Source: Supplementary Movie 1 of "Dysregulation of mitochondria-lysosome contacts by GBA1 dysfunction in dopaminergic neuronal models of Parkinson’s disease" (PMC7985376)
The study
The authors film mitochondria and lysosomes in living human midbrain dopaminergic neurons made from induced pluripotent stem cells. They ask how the two organelles interact, and whether this depends on GBA1, which encodes a lysosomal enzyme linked to Parkinson's disease.

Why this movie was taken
It is part of the basic description in wild-type neurons from healthy controls, without drug treatment. Mitochondria are red (Mito-RFP) and lysosomes are green (Lyso-GFP). It is confocal time-lapse imaging, shown as one small, strongly enlarged two-colour crop in the centre of a black frame. Which part of the neuron is shown is not stated. Frames are 2 s apart; the printed clock runs from 00:00 to 00:44 (min:s), 23 frames in all. Playback is 10x real speed. Scale bar 500 nm. A white arrow added by the authors marks the site they follow; it is drawn filled in the first frame and as an outline in the last.

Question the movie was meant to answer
How do lysosomes and mitochondria behave relative to each other over time in a living human neuron?

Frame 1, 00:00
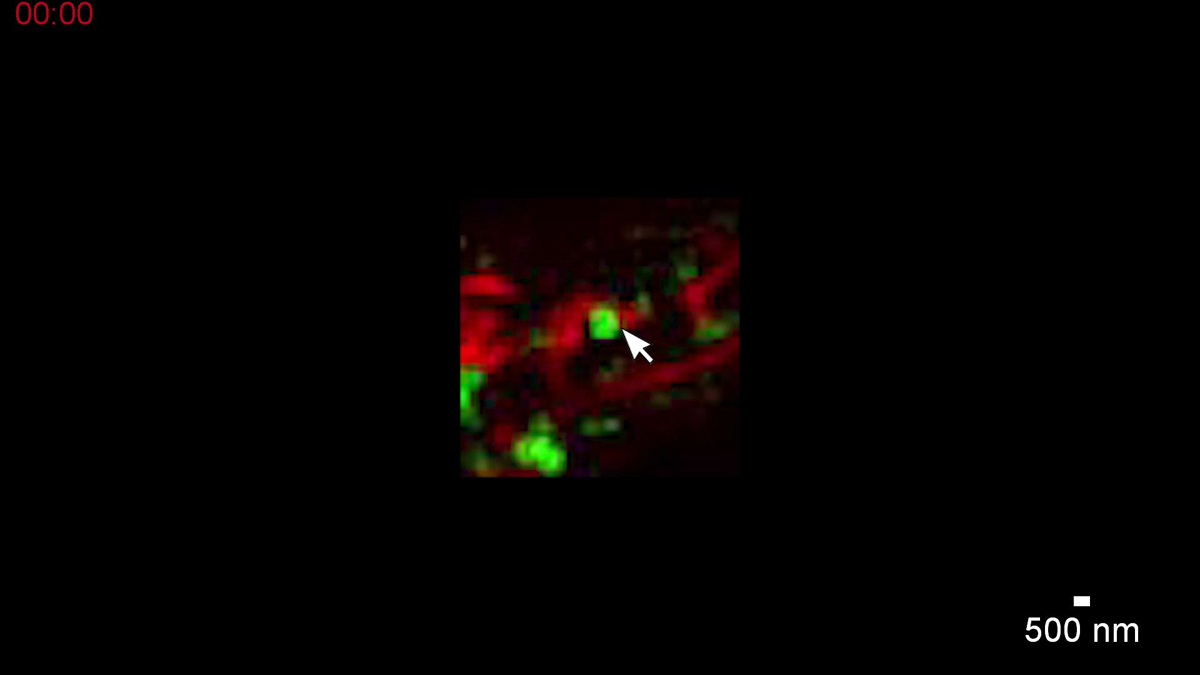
In this dopaminergic neuron, mitochondria and lysosomes share crowded cytoplasm. Mitochondria supply ATP and buffer calcium, a heavy load in these long, electrically active cells, while lysosomes degrade cargo and also store calcium, lipids and metals. GBA1's product, glucocerebrosidase, breaks down glucosylceramide inside the lysosome. From other cells we know that the two organelles can form membrane contacts without fusing or mitophagy: active, GTP-bound RAB7 on the lysosome promotes tethering, and mitochondrial FIS1 recruits the RAB7 GAP TBC1D15, which drives GTP hydrolysis and release. Such contacts can exchange calcium and lipids and mark fission sites. The movie asks whether a pair in a healthy neuron stays together or separates, giving a baseline for GBA1-mutant cells.

At the start, the arrowed lysosome, a compact Lyso-GFP body a little under 1 µm across, already lies against a Mito-RFP-labelled mitochondrion, with more mitochondrial signal on its other side. Nearby, a long, thin mitochondrion runs through the cytoplasm, other mitochondria are densely packed, and several lysosomes are clustered, while fainter Lyso-GFP spots are scattered between them. The arrowed pair is therefore a candidate contact, but confocal resolution cannot show a tether's roughly 10 nm gap, and one frame cannot distinguish tethering from chance crowding. Persistence or joint movement would favour tethering.

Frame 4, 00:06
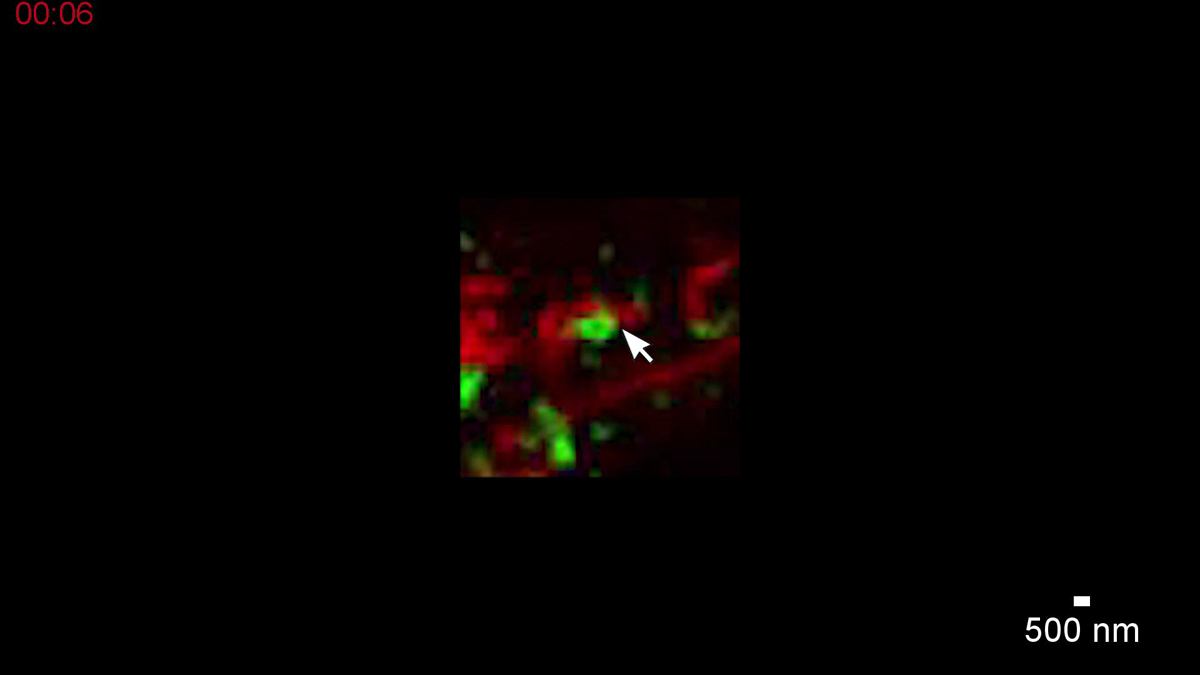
The arrowed lysosome stays against its mitochondrion for these 6 s while other lysosomes nearby rearrange, which slightly favours attachment over a chance pass. The 00:02 image repeats the first one, so independent evidence of persistence begins at 00:04. The Lyso-GFP body is round until then; by 00:06 it has widened to about 1.5 µm and its centre has shifted roughly 0.3 µm toward the larger mitochondrial segment, with overlapping signal at that edge. Mito-RFP already ran over its upper side at the start and still does, so the mitochondrial signals flanking it may belong to one organelle curving around the lysosome, though signal overlapping in depth could give the same picture.

The neighbouring cluster changes more: by 00:04 its lysosomes have gone from a compact group to an elongated row, and faint Lyso-GFP spots have changed position. Motors pulling along microtubules probably drive this, so the cytoplasm is not static. The long mitochondrion barely moves. Six seconds is still short, since contacts in other cells last about 60 s on average (PMC12563939), and overlap alone does not show fusion or mitophagy.

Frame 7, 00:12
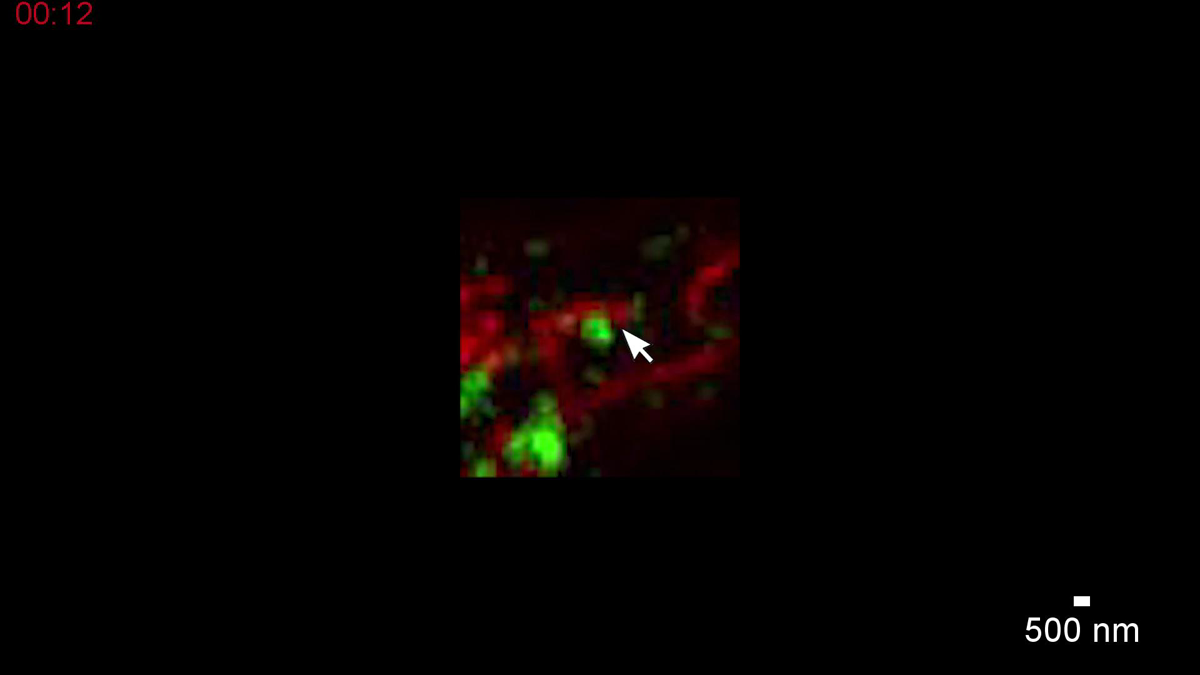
The arrowed lysosome keeps its place under the mitochondrion for a full 12 s, while smaller Lyso-GFP bodies come and go around it, which strengthens the case for a tether. The widening at 00:06 was temporary: the lysosome is compact again by 00:08 and has not moved lastingly, so a small vesicle passing or a brief change of shape or depth explains it better than a real shift. Mito-RFP now looks more continuous over the lysosome and down one side, supporting a single bent mitochondrion, with contact mainly along the lysosome's upper face.

A fainter lysosome lies near the mitochondrion's far end at 00:08 and 00:10 but is largely gone by 00:12, so nearness alone does not hold every lysosome here. The neighbouring row gathers into a broader clump, probably through motor-driven movement. Slow local diffusion or cytoskeletal confinement could still hold the arrowed pair together, since the mitochondrion itself hardly moves and joint movement remains untested.

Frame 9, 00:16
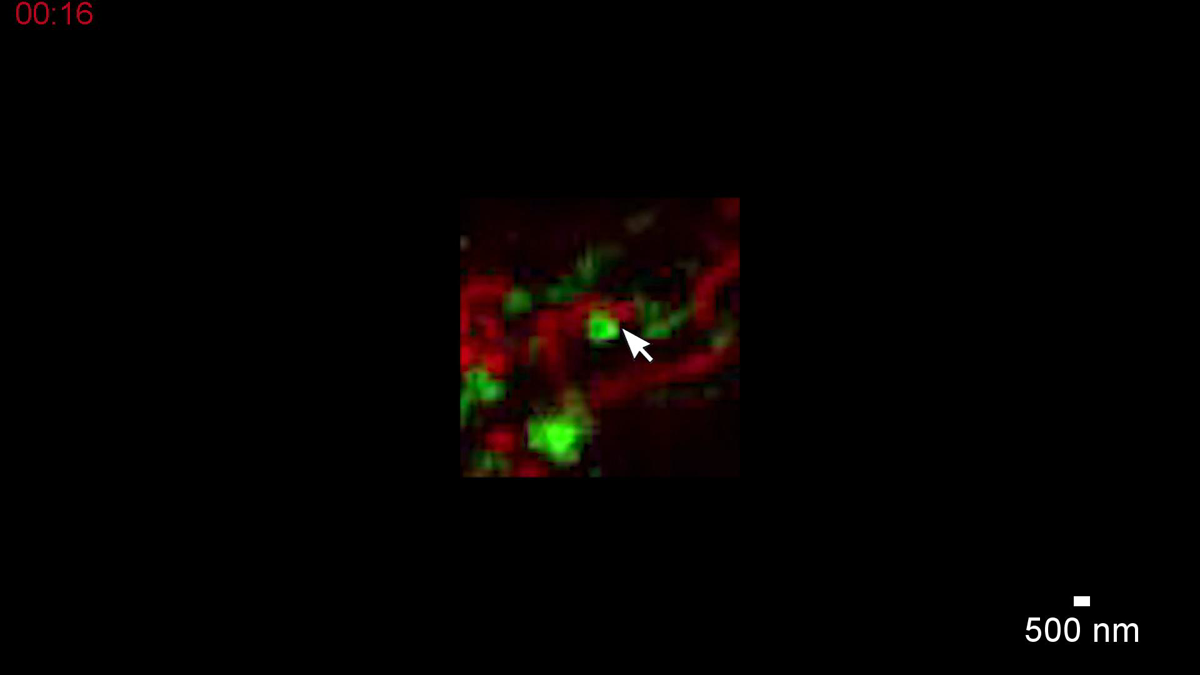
The arrowed lysosome stays docked for 16 s while other lysosomes move quickly close by, so a generally stiff or slow cytoplasm is now a weaker explanation for its stability. A Lyso-GFP body appears about 1 µm beyond the mitochondrion at 00:14, and by 00:16 that area holds streaked signal, with another elongated streak past the mitochondrion's end. The smearing probably reflects lysosomes moving during the scan, perhaps motor-driven along microtubules, though 2 s sampling cannot link individual bodies. These lysosomes look fainter and possibly smaller, so size or local caging could still contribute to the difference.

At 00:14 the arrowed lysosome gains a brief extension on its mitochondrion-free side, then is compact again by 00:16; a passing vesicle or brief tubule would fit, with no lasting split or fusion shown. Mito-RFP forms a clearer arch with a descending limb, supporting one bent mitochondrion, and no fission is visible at the contact. The large lysosomal clump becomes more compact and shifts roughly half a micrometre.

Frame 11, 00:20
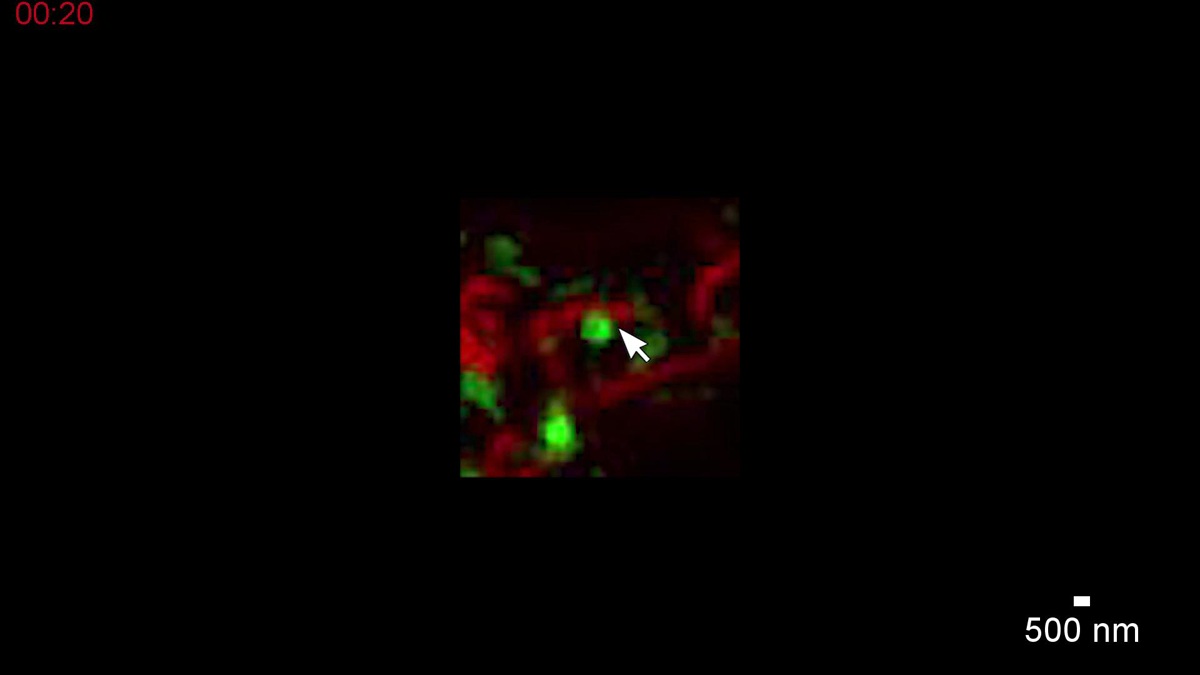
The arrowed lysosome remains docked through 20 s, sitting beneath its mitochondrion with no gap opening between them. Mito-RFP is patchy around it at 00:18 but forms a continuous arch again by 00:20, so the mitochondrion has not visibly divided at the contact. The lysosome's slight shift, about 0.2 µm along the arch since 00:16, is too small to count as joint movement.

Fainter lysosomes keep moving past: Lyso-GFP on the mitochondrion's other side stretches into a streak at 00:18, and by 00:20 a rounded body lies over 1 µm farther away, consistent with motor-driven transport. A small lysosome also overlaps the descending mitochondrial limb at 00:18 and 00:20, perhaps a second contact or just a pass.

The large clump loses its side lobes, leaving a bright core that barely moves. Smaller lysosomes probably left it or drifted out of focus. That core's stability tempers the tethering argument, since large, bright lysosomes may simply be less mobile here. The comparison is not clean, though: Mito-RFP also lies at the core's edge and a short mitochondrion sits about 1 µm away, so it may have a mitochondrial partner of its own.

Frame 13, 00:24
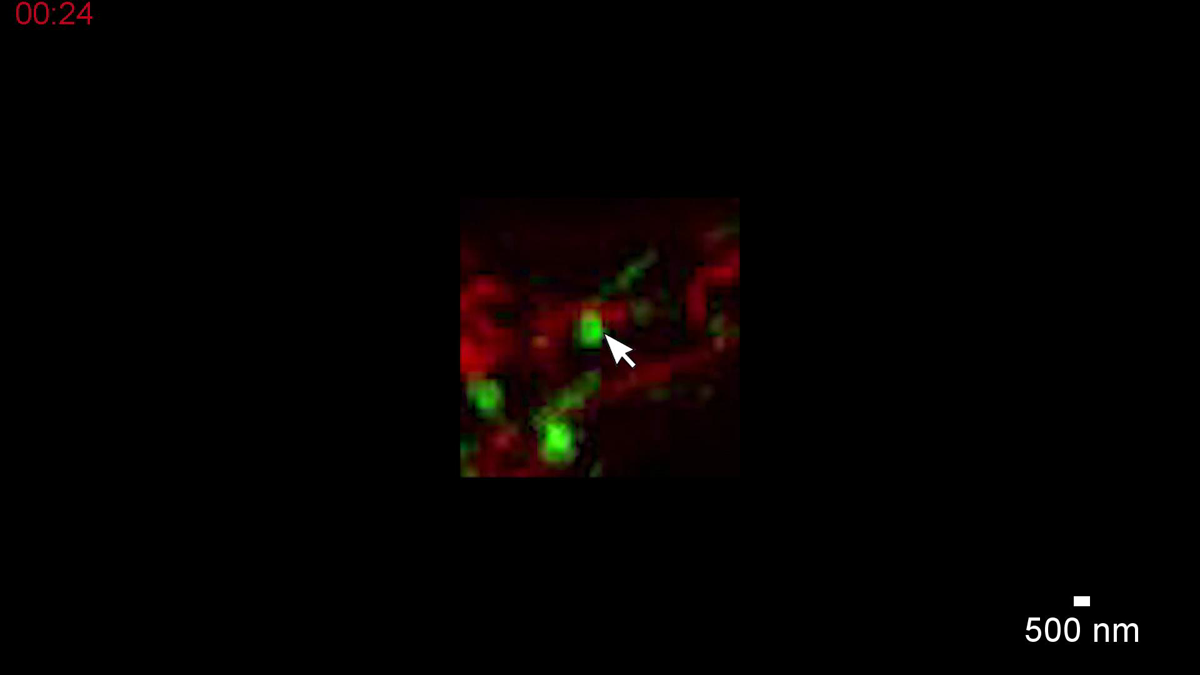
The arrowed lysosome is still docked at 24 s, now outlasting another round of traffic on both sides of its mitochondrion. By 00:24 it has lengthened slightly toward the Mito-RFP arch, with mixed signal at its upper end. It may be pressing against or sliding over the mitochondrial surface, but its shift of well under half a micrometre again falls short of joint movement. The descending limb fades as Mito-RFP weakens more widely, so a slight focus change is likelier than fission.

Fainter lysosomes keep relocating. The rounded body that lay beyond the mitochondrion is gone by 00:24, and Lyso-GFP just outside the arch becomes an oblique streak about 2 µm long. A similar streak reaches from the large, bright lysosome toward the long mitochondrion's near end. Each could be vesicles in single file on a microtubule, a tubule, or one body smeared during the scan. The large lysosome itself stays put, so size-related low mobility still competes with tethering.

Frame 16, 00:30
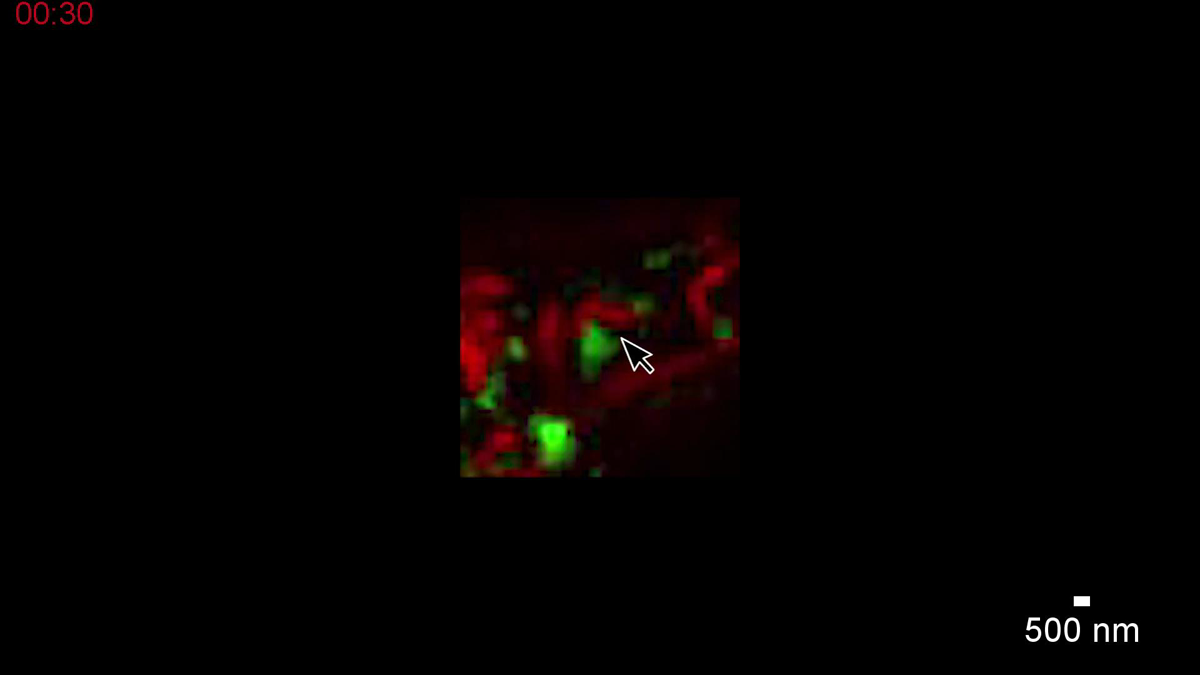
The arrowed lysosome now steps away from its mitochondrion, after at least 26 s of close apposition in which it had slid about half a micrometre along the arch since 00:16. At 00:26 Lyso-GFP still overlaps the Mito-RFP arch. By 00:28 the lysosome has jumped about 0.5 µm, roughly 0.3 µm of it away from the arch and the rest back along it; it has dimmed by about a quarter and trails a faint tail, while the arch stays put. Mito-RFP over its upper part drops to less than half. The authors' arrow becomes an outline at 00:28; in another movie of the study, from corrected control neurons, the same switch comes as a lysosome steps off its mitochondrion, so they evidently score this as release. The step fits untethering, probably with motor pull; in other cells, RAB7 GTP hydrolysis permits release, but nothing here reports it. A narrow tip still reaches the arch at 00:30, so separation is not clean at this resolution.

The streak beside the large lysosome shrinks to a body between the two at 00:26 and then disappears as the tail appears, so a second lysosome joining or overlapping the arrowed one could explain part of the change, and movement in depth could explain the dimming. The descending limb now looks separate from the arch: fission is possible, but so is a focus shift, given its earlier fading. The large lysosome remains in place.

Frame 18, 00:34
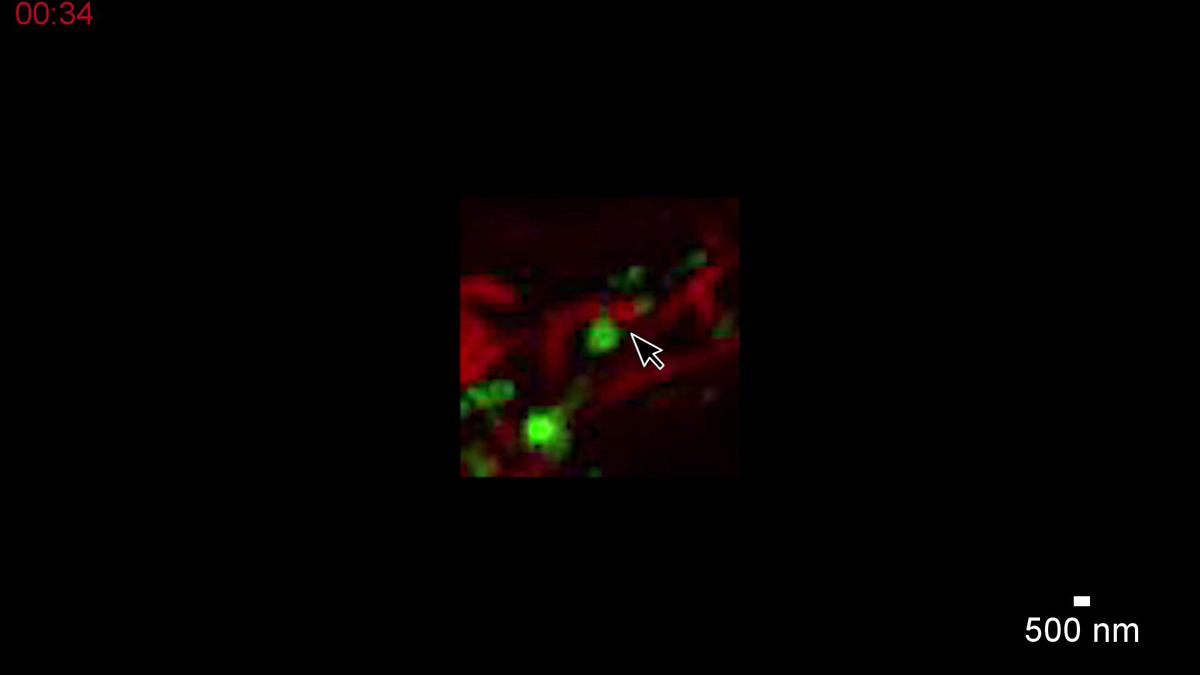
The arrowed lysosome loosens but does not travel off: by 00:32 it has lost its tail and is rounded again, and by 00:34 it lies about 0.3 µm closer to the Mito-RFP arch than at 00:30. Mito-RFP over its upper part is still only about 60% of what it was at 00:26, and the authors keep the arrow as an outline, so its return is partial. Release followed by drifting in place, or by the start of re-docking, would fit, and so would a lysosome pivoting on one remaining tether; a second lysosome overlapping and moving off could explain the lost tail. At 00:34 a thin Lyso-GFP point extends onto the arch, perhaps a short tubule or a vesicle crossing it.

The mitochondrion changes more than before. From 00:32 Mito-RFP spans much of the dark gap of just over 1 µm between the arch's far end and a neighbouring curved mitochondrion, whose outline also changes. One mitochondrion may have extended toward the other, but a segment coming into focus could look the same, and joined signal does not prove fusion. The small lysosome at the arch's far end sits beside this new link. The descending limb joins the arch again, so its apparent gap was more likely a focus change than fission.

Lysosomes beyond the arch and beside the packed mitochondria keep rearranging, and a faint streak reappears from the large lysosome, suggesting a reused track or recurrent tubulation.

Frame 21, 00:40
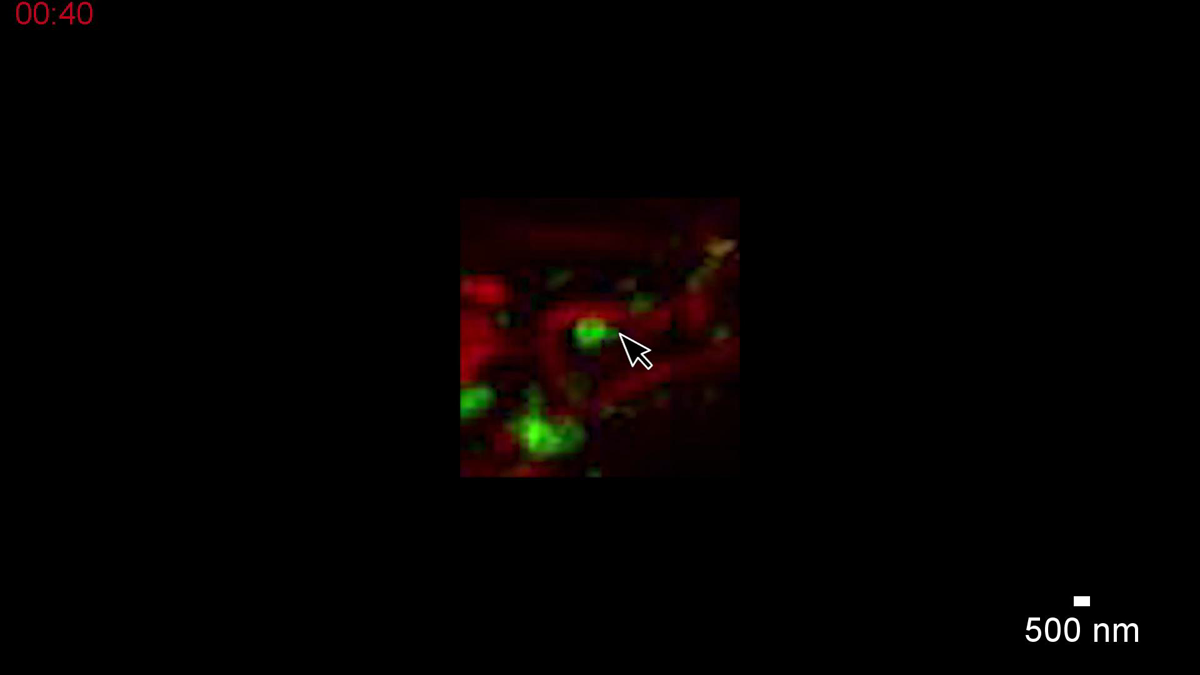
The arrowed lysosome now closes up on its mitochondrion again and creeps along it. At 00:36 the two signals barely overlap; by 00:38-00:40 Lyso-GFP again overlaps the lower edge of the Mito-RFP arch, nearly as much as before the step at 00:28, and by 00:40 the lysosome is flattened there. Over 6 s it moves about 0.3-0.4 µm beneath the arch toward the bend, the same direction as its slide before 00:28. The mitochondrion barely follows, so this fits sliding along the surface, perhaps through renewed mobile tethers, better than joint transport. The authors still draw an outlined arrow, so they do not score this as contact; a lysosome lying above or below the mitochondrion could overlap in the same way.

The new link between the arch and its curved neighbour persists, continuous at 00:36 and patchier afterwards. A faint, long mitochondrion also appears beyond the arch from 00:36, which supports a focus change as part of the explanation. The arch itself is patchy at 00:38 but continuous at 00:40, so no fission is evident. A small, faint lysosome can still be found near its far end, which weakens the idea that only large lysosomes stay put.

The streak from the large lysosome nearly reaches the arrowed one at 00:36, then fades. By 00:40 the large body has spread into lobes with a projection, either tubulation or several clustered lysosomes rearranging.

